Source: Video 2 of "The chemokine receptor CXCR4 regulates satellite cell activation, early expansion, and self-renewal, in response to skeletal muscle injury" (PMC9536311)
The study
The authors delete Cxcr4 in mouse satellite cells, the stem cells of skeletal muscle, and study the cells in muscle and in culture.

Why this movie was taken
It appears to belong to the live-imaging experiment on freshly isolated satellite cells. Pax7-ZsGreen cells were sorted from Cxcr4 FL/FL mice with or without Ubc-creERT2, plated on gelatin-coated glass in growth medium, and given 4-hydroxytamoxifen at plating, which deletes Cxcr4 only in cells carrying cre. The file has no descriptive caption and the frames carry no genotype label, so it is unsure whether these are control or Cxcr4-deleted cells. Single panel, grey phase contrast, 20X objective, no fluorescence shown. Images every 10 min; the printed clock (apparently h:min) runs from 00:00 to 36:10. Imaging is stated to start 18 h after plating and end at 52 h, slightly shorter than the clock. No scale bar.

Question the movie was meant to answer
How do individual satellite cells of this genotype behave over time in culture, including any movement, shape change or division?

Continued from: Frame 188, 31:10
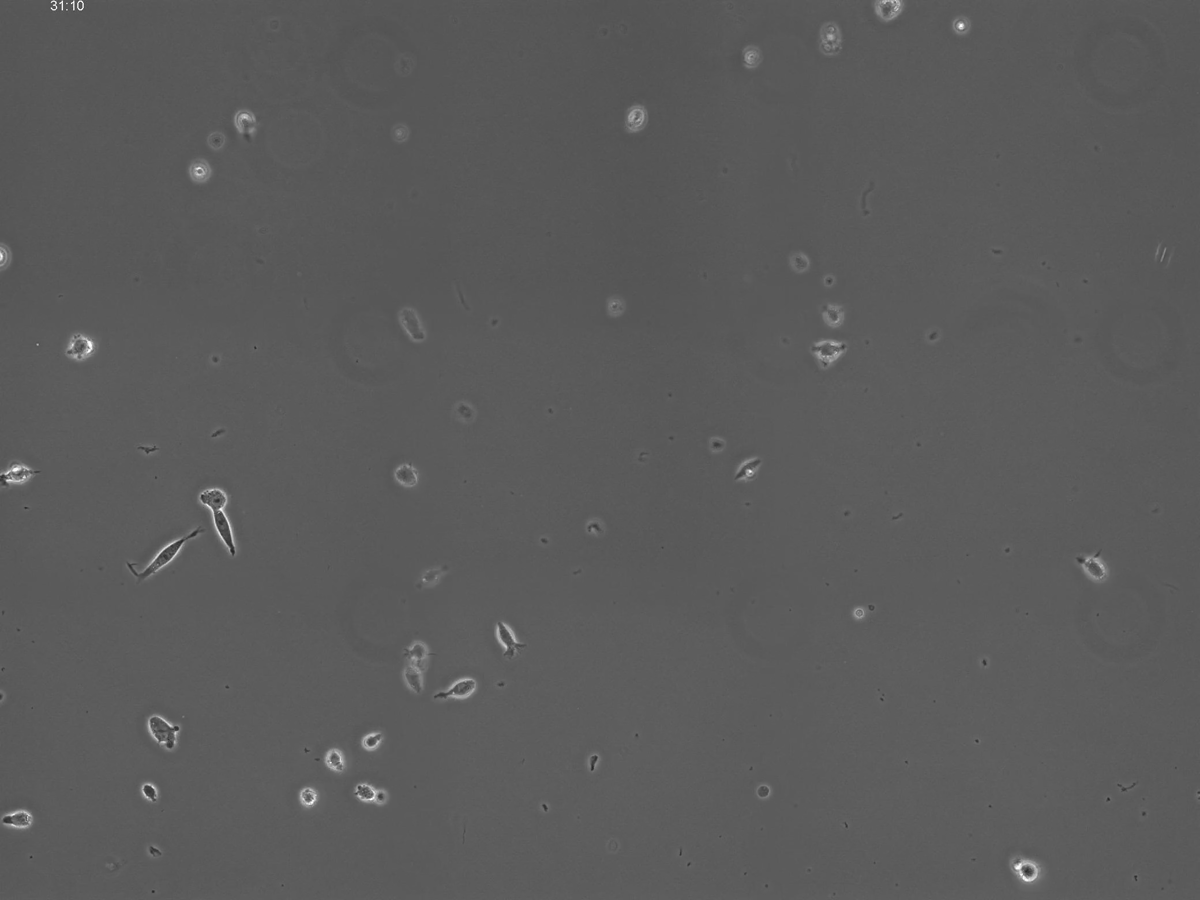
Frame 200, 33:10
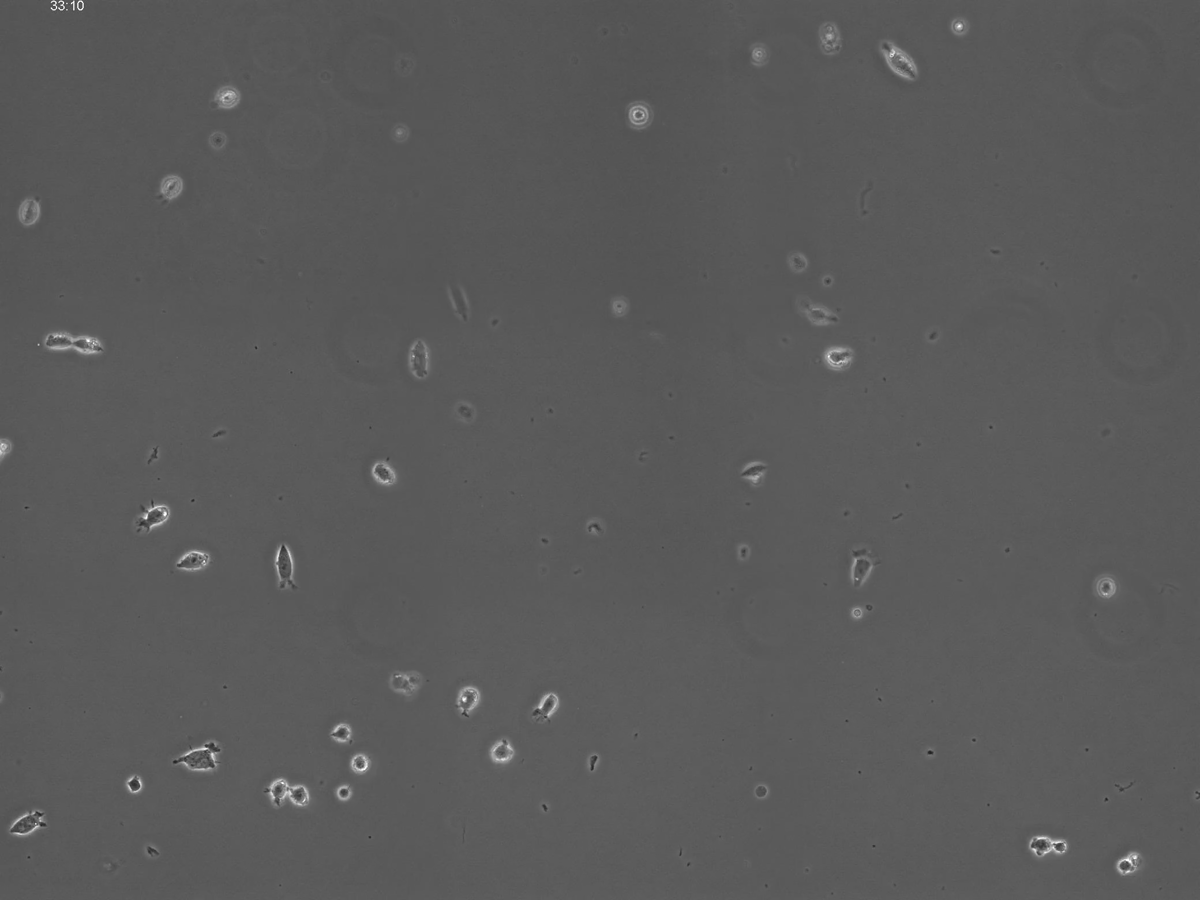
The satellite cells are still entering mitosis, at about 49 to 51 h after plating. The clearest case is the granular left-edge cell: it is smooth and round from 31:50 to 32:20, oval at 32:30, two cells at 32:40, each a little under half the mother's volume by diameter, and by 33:10 these re-spread end to end. Mitotic rounding, cleavage and renewed adhesion fit that sequence well. The cell is one of the central-left sisters born at about 20:50, so this is a second division after roughly 12 h. The bottom-right cell, round for about 50 minutes, becomes two cells by 31:30 that separate from 32:10, each with a small attached body. That also fits mitosis, although it happened close to the field edge.

Around these events, adhesion keeps turning over. The mid-left trio shortens and parts, then two cells overlap at 32:30 and separate again, further evidence against fusion. The larger bottom-left cell flattens, becomes a long forked spindle and recoils. Its compact partner is again separate.

The small body on a cell of the lower-left group detaches by 32:20, carries a thin tail at 33:00 and is round at 33:10. A simple retracting bleb is unlikely; it may be a small motile cell or a shed cytoplasmic fragment.

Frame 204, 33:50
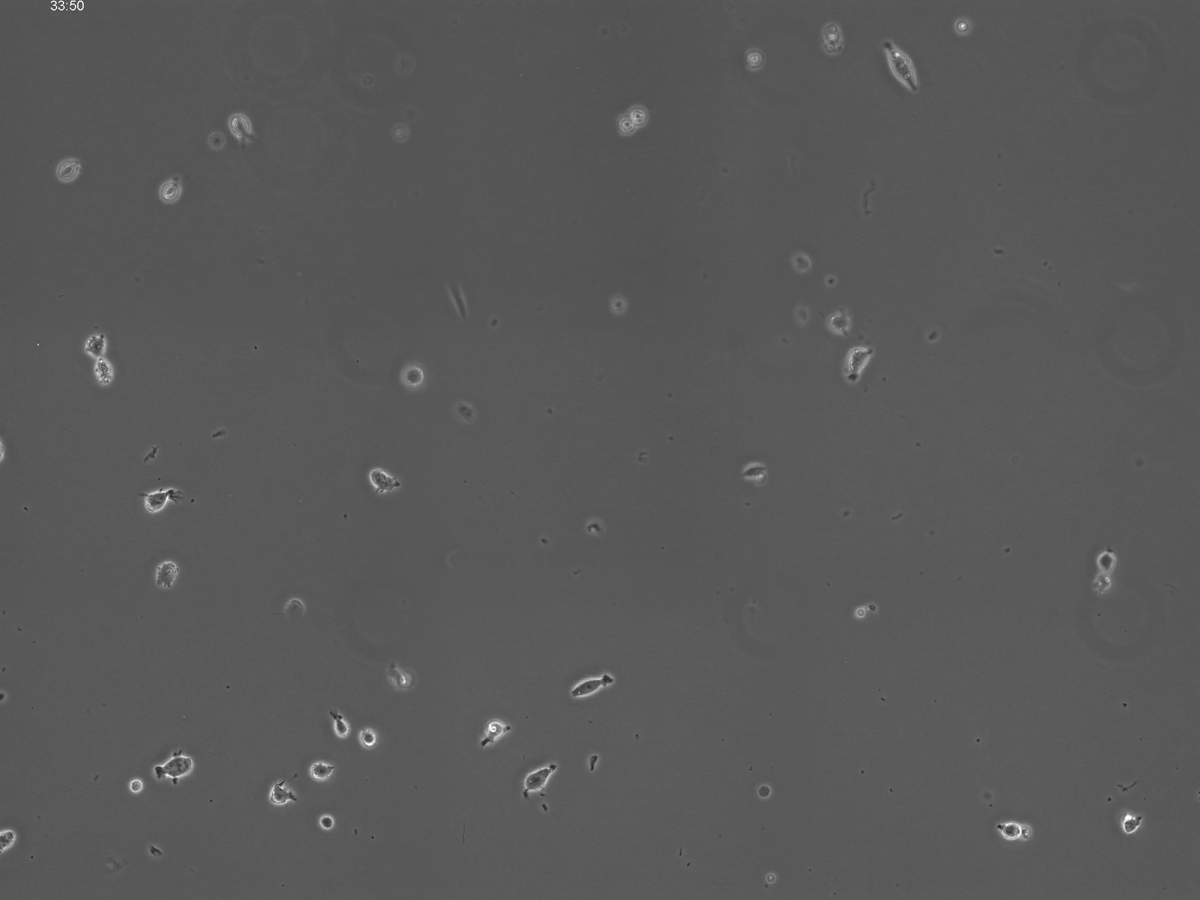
The satellite cells are still dividing at about 51 to 52 h after plating, with two new candidates. The long-rounded cell near the upper middle turns oval at 33:30 and two-lobed by 33:40. The round cell toward the right edge becomes a doublet of similar bodies at 33:40, which pivots but stays joined. No neighbour was seen approaching either cell, so cleavage is the likeliest reading, but separation is still needed to confirm it.

The left-edge sisters pack into one outline by 33:40, then reopen as two touching cells at roughly right angles to their first axis. Daughters can evidently re-adhere and overlap without fusing.

Two attached cells lose contrast instead. The mid-left spindle shortens over trailing threads, probably retraction fibres, and fades to a faint crescent, while the forked cell right of centre thins and is gone by 33:50. Extreme flattening, detachment or death could each explain this. The bottom-left cell stays stretched until 33:40, then recoils within ten minutes.

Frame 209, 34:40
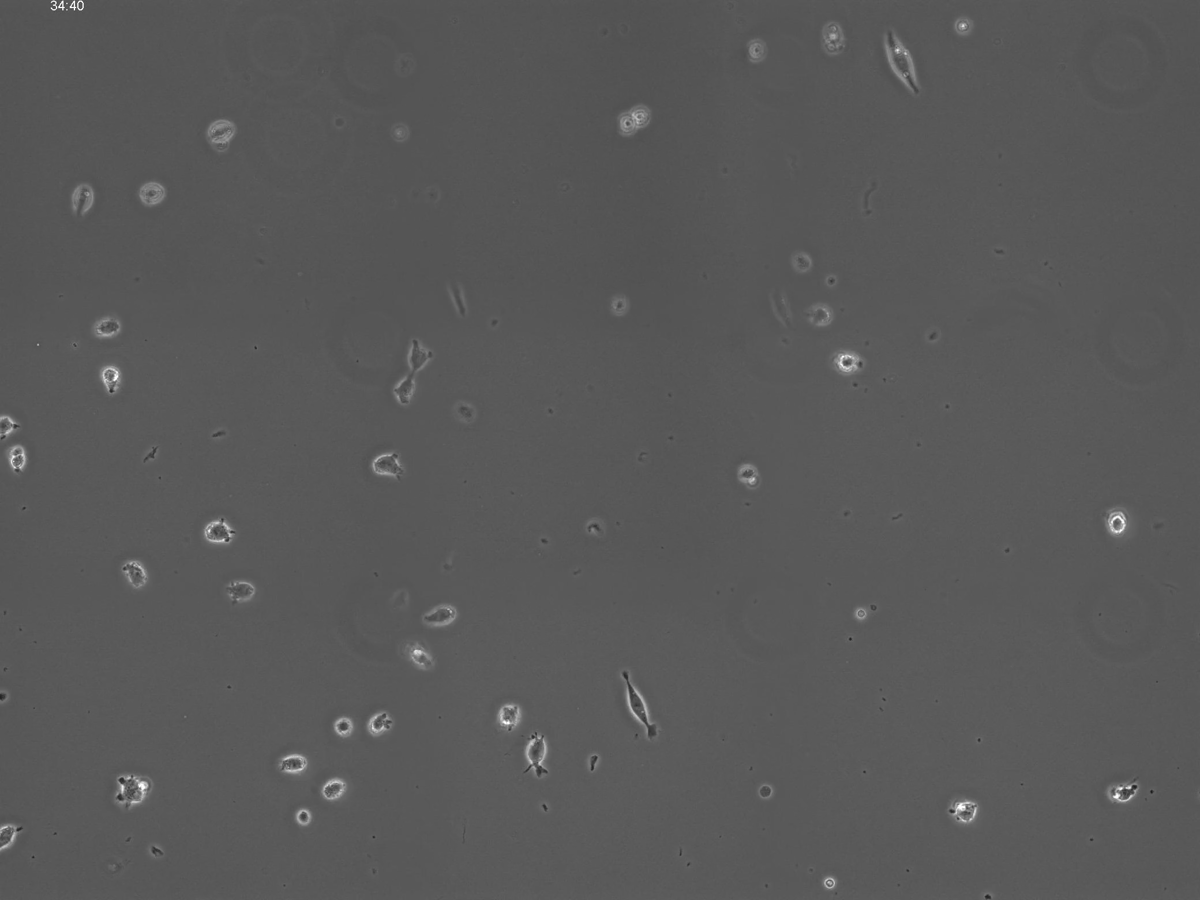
The satellite cells supply another strong case for division, at about 52 h after plating. The round cell left of centre becomes lobed at 34:10, a clear doublet by 34:20 and two spindles joined end to end by 34:40, fitting cytokinesis followed by immediate re-adhesion. The left-edge sisters now crawl apart, supporting their division. The upper-middle doublet is still joined. The one toward the right edge opens a clear gap at 34:00, touches again at 34:10 and packs into a single round outline by 34:20; that brief separation supports cleavage, with the daughters re-adhering and overlapping.

The mid-left cell that had faded to a crescent regains contrast from 34:10 and crawls on as an oval cell, and a nearly invisible neighbour likewise becomes distinct by 34:30. I should drop death or permanent detachment as explanations for the first; temporary extreme flattening fits better.

The lower spindle rounds, then re-extends at a steep angle to its former axis, another polarity reset. The larger bottom-left cell contacts and overlaps its compact partner. The right-of-centre cell rounds and brightens, but shows no cleavage.

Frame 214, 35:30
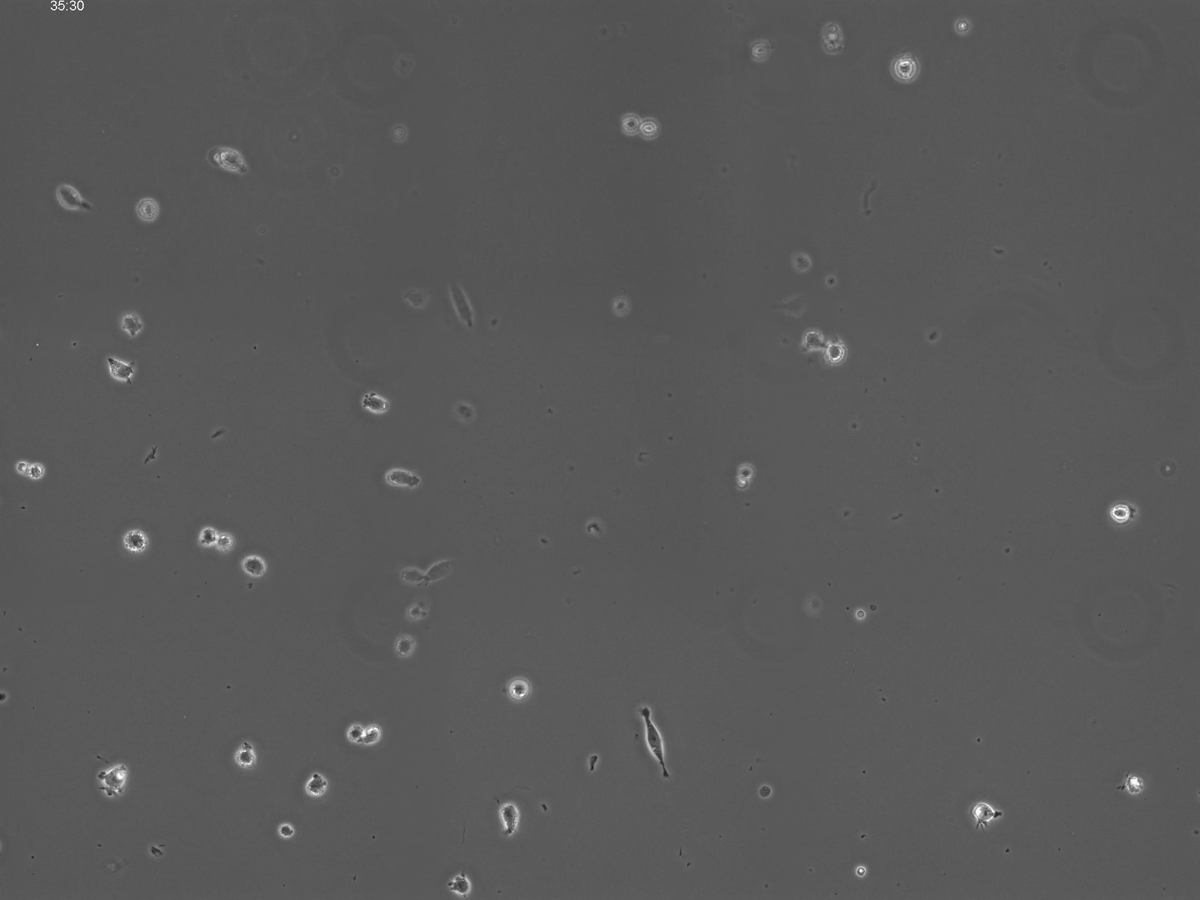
The satellite cells supply another strong division, at about 53 h after plating. A cell at mid-left draws in its short processes by 34:50, stays round and bright for some 20 minutes, then becomes a tight doublet at 35:20. Its neighbour is a separate cell, stretching against it at that moment and recoiling by 35:30. The two spindles left of centre move well apart, supporting their division; one flattens almost to invisibility.

Contact explains another pair: a right-of-centre neighbour crawls up to the bright round cell. The left-edge doublet is ambiguous, since one sister could have returned or the other divided. The upper-middle pair pivots but stays joined.

The mid-left oval cell joins a loose chain, loses contrast again and emerges rounded, while two faint cells meet end to end, reinforcing reversible flattening and adhesion. The long upper-right spindle collapses into a bright sphere between 35:20 and 35:30, perhaps mitotic rounding, but contraction alone could do this.

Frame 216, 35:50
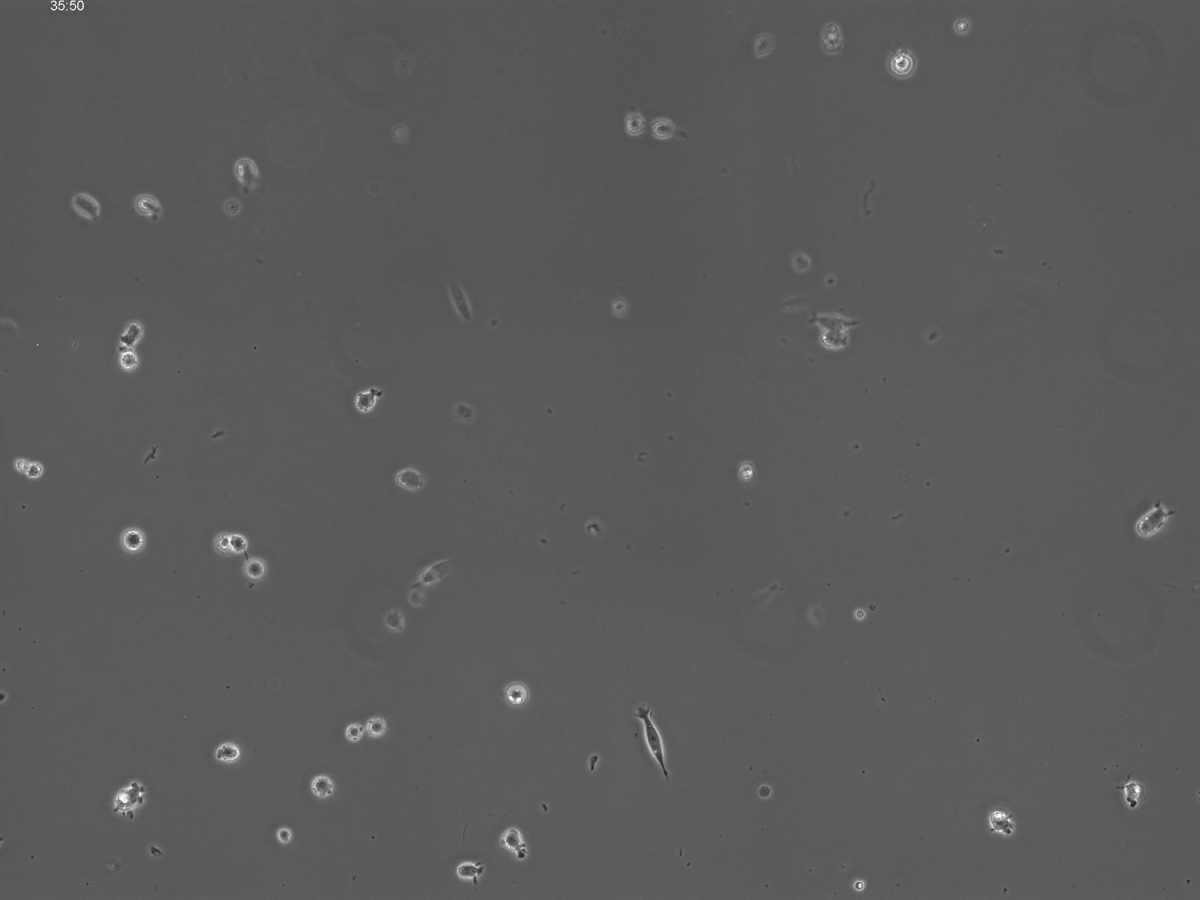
The satellite cells supply the separation that one candidate division lacked. At about 54 h after plating, the upper-middle doublet opens a gap by 35:50 and one cell sprouts a short tail, which favours cytokinesis followed by renewed adhesion. The touching pair at lower left also parts, though separation alone does not establish its origin. The newer mid-left doublet stays joined while one of its cells sends a thin process to the round neighbour.

The bright upper-right sphere remains single, so mitosis there is unresolved. The right-edge cell instead goes from bright and round to an angular, tailed oval within ten minutes, showing how quickly contraction can reverse without cleavage.

Contact still creates false doublets: two separate cells near the left edge crawl together. The right-of-centre pair overlaps as one cell spreads broadly across the other. In the faint chain left of centre, four visible cells become three, probably through overlap or extreme flattening, although detachment is possible.

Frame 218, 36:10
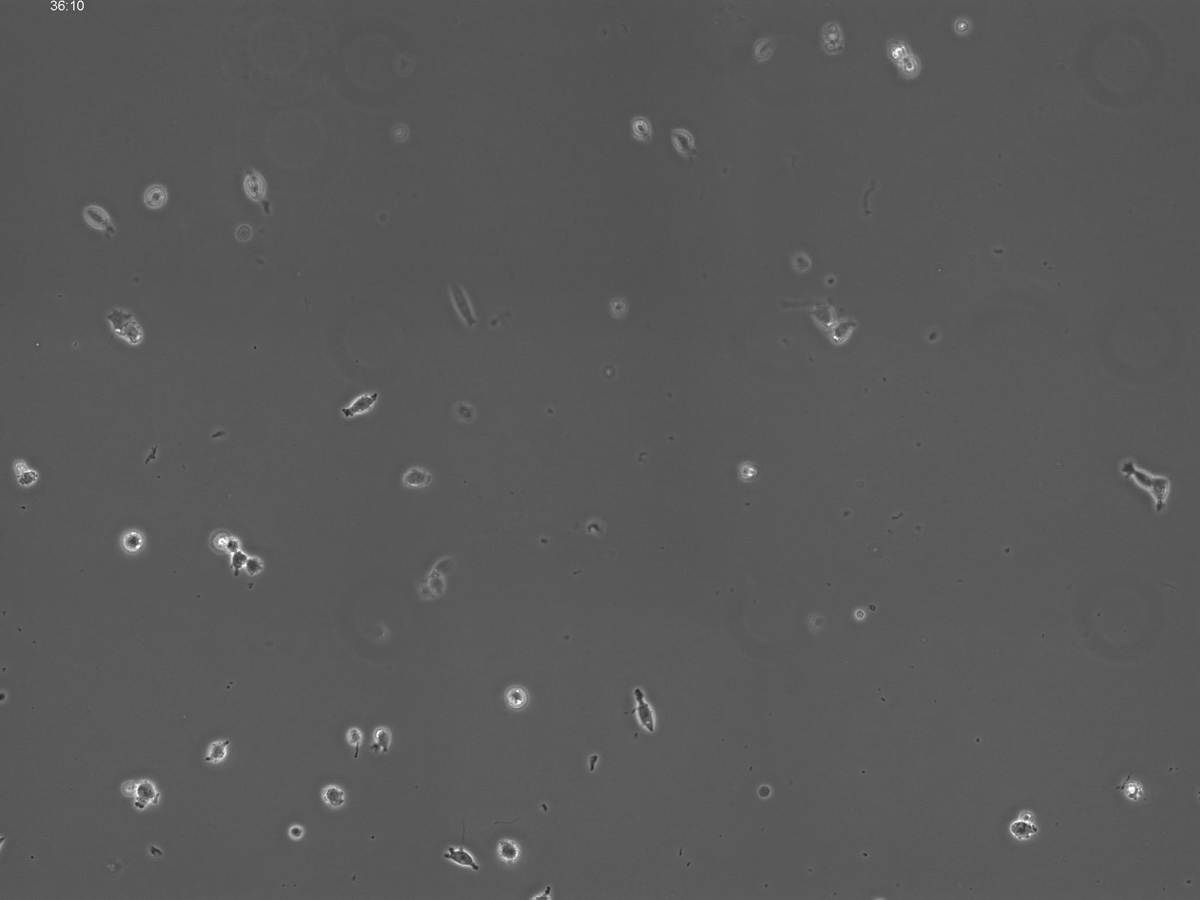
The satellite cells are still dividing as the record ends, about 54 h after plating. The bright upper-right sphere cleaves into two similar bodies by 36:00, each about three-quarters of its diameter and so close to half its volume, and lengthens as a joined doublet by 36:10. Its earlier collapse was therefore probably mitotic rounding. At mid-left, the round neighbour of the newer doublet also becomes two cells by 36:00, and all four form a short chain by 36:10. Division followed by cell–cell adhesion is likely, though neither new pair has separated.

The upper-middle sisters move further apart, strengthening their division. The close pair at lower left separates and both put out short processes. The right-edge cell stretches into a fork-ended spindle within 20 minutes, while the lower spindle advances its front slightly and pulls in much of its rear, consistent with actomyosin contraction. One faint cell below the central-left chain nearly vanishes, through flattening or detachment.

Overall, these cells crawl well before their first probable divisions at about 34 h, then keep moving between asynchronous divisions. Without a genotype label, none of this can be assigned to CXCR4.

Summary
Satellite cells removed from their niche must adhere, polarise and leave quiescence. At clock 00:00, about 18 h after plating, most are small, round and separate. By 04:20 several crawl, and by 08:00 some are long spindles. Much of the attached cells' movement couples front extension to rear shortening, probably through adhesion turnover and actomyosin contraction. Shape remains reversible: spindles recoil within ten minutes, round up and re-extend, sometimes along new axes. Some small round bodies probably drift instead.

The first probable division begins at about 15:50, about 34 h after plating, as stacked bodies that lie side by side by 16:40 and separate later. A wave of first divisions follows, at about 19:40 (left edge), 19:50 (bottom right), 20:40 (right edge), 20:50 (central left), 23:50 (right of centre), 25:00 (central spindle) and 26:20 to 27:10 (upper left, lower and central cells). Second divisions overlap with it: the bottom-left founder's two daughters divide at about 26:40 and 28:50, giving four cells, and a central-left daughter divides at 32:40. These cycles of 11 to 13 h are close to the 10 h average seen on cultured fibres (PMC3157006). Cells are usually smooth and round for tens of minutes beforehand, then re-spread and crawl, sometimes after hours of contact. Unrelated cells also adhere, overlap and part, so touching alone does not show division. Movement speeds up with time: the median displacement of tracked bodies over 20 minutes rises nearly threefold from the first to the last six hours. Entry, exit and drift also change the cell number.

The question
Mostly, for this field. Individual cells change shape repeatedly, crawl and divide asynchronously. Spreading is clear between 00:00 and 12:10; 25:20–25:40 shows extension and recoil during migration. The left-edge spindle's rounding and splitting at 19:20–19:40, the granular left-edge cell from 31:50 to 33:10, and the upper-middle cell's doublet at 33:40 that separates by 35:50 are good evidence for division. Some other doublets remain uncertain because cells converge, overlap and cross the field edge.

The genotype is unlabelled, so the movie alone cannot say whether losing CXCR4 alters any behaviour. The paper's other movie, filmed for a similar time, shows cells that hardly move, with no obvious division in the frames compared, a striking contrast; but the frames compared carry no genotype label either, so which movie lacks CXCR4 cannot be read from them. Without nuclear labels or a scale bar, some lineages and all absolute speeds are also unavailable.

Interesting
1. Several round bodies, including the bright one near the upper-right corner, barely move or spread from 00:00 to 36:10. They could be satellite cells resisting activation, dead cells or contaminants. Their persistence is clear; their identity is not. ZsGreen imaging with a viability dye and EdU would distinguish these.

2. Cells form contacts that reverse. The mid-left cells merge in outline and reopen between 30:00 and 31:10, and sisters stay joined for hours: nearly five for the central-left pair. On fibres, too, sisters stay together or reassociate and unrelated cells associate (PMC3157006). This suggests regulated cell–cell adhesion rather than fusion. I am fairly confident about reversibility, but not the mechanism. Membrane and nuclear labels with cadherin blockade could test it.

3. Polarity is sometimes kept and sometimes reset: a spindle regrows along nearly the same axis at 08:20, whereas the lower spindle takes new axes around 16:30 and 34:40. Surviving adhesions may preserve direction, with fuller rounding erasing it. The axis changes are clear; this cause is a guess. Paxillin and centrosome reporters with myosin inhibition could test it.

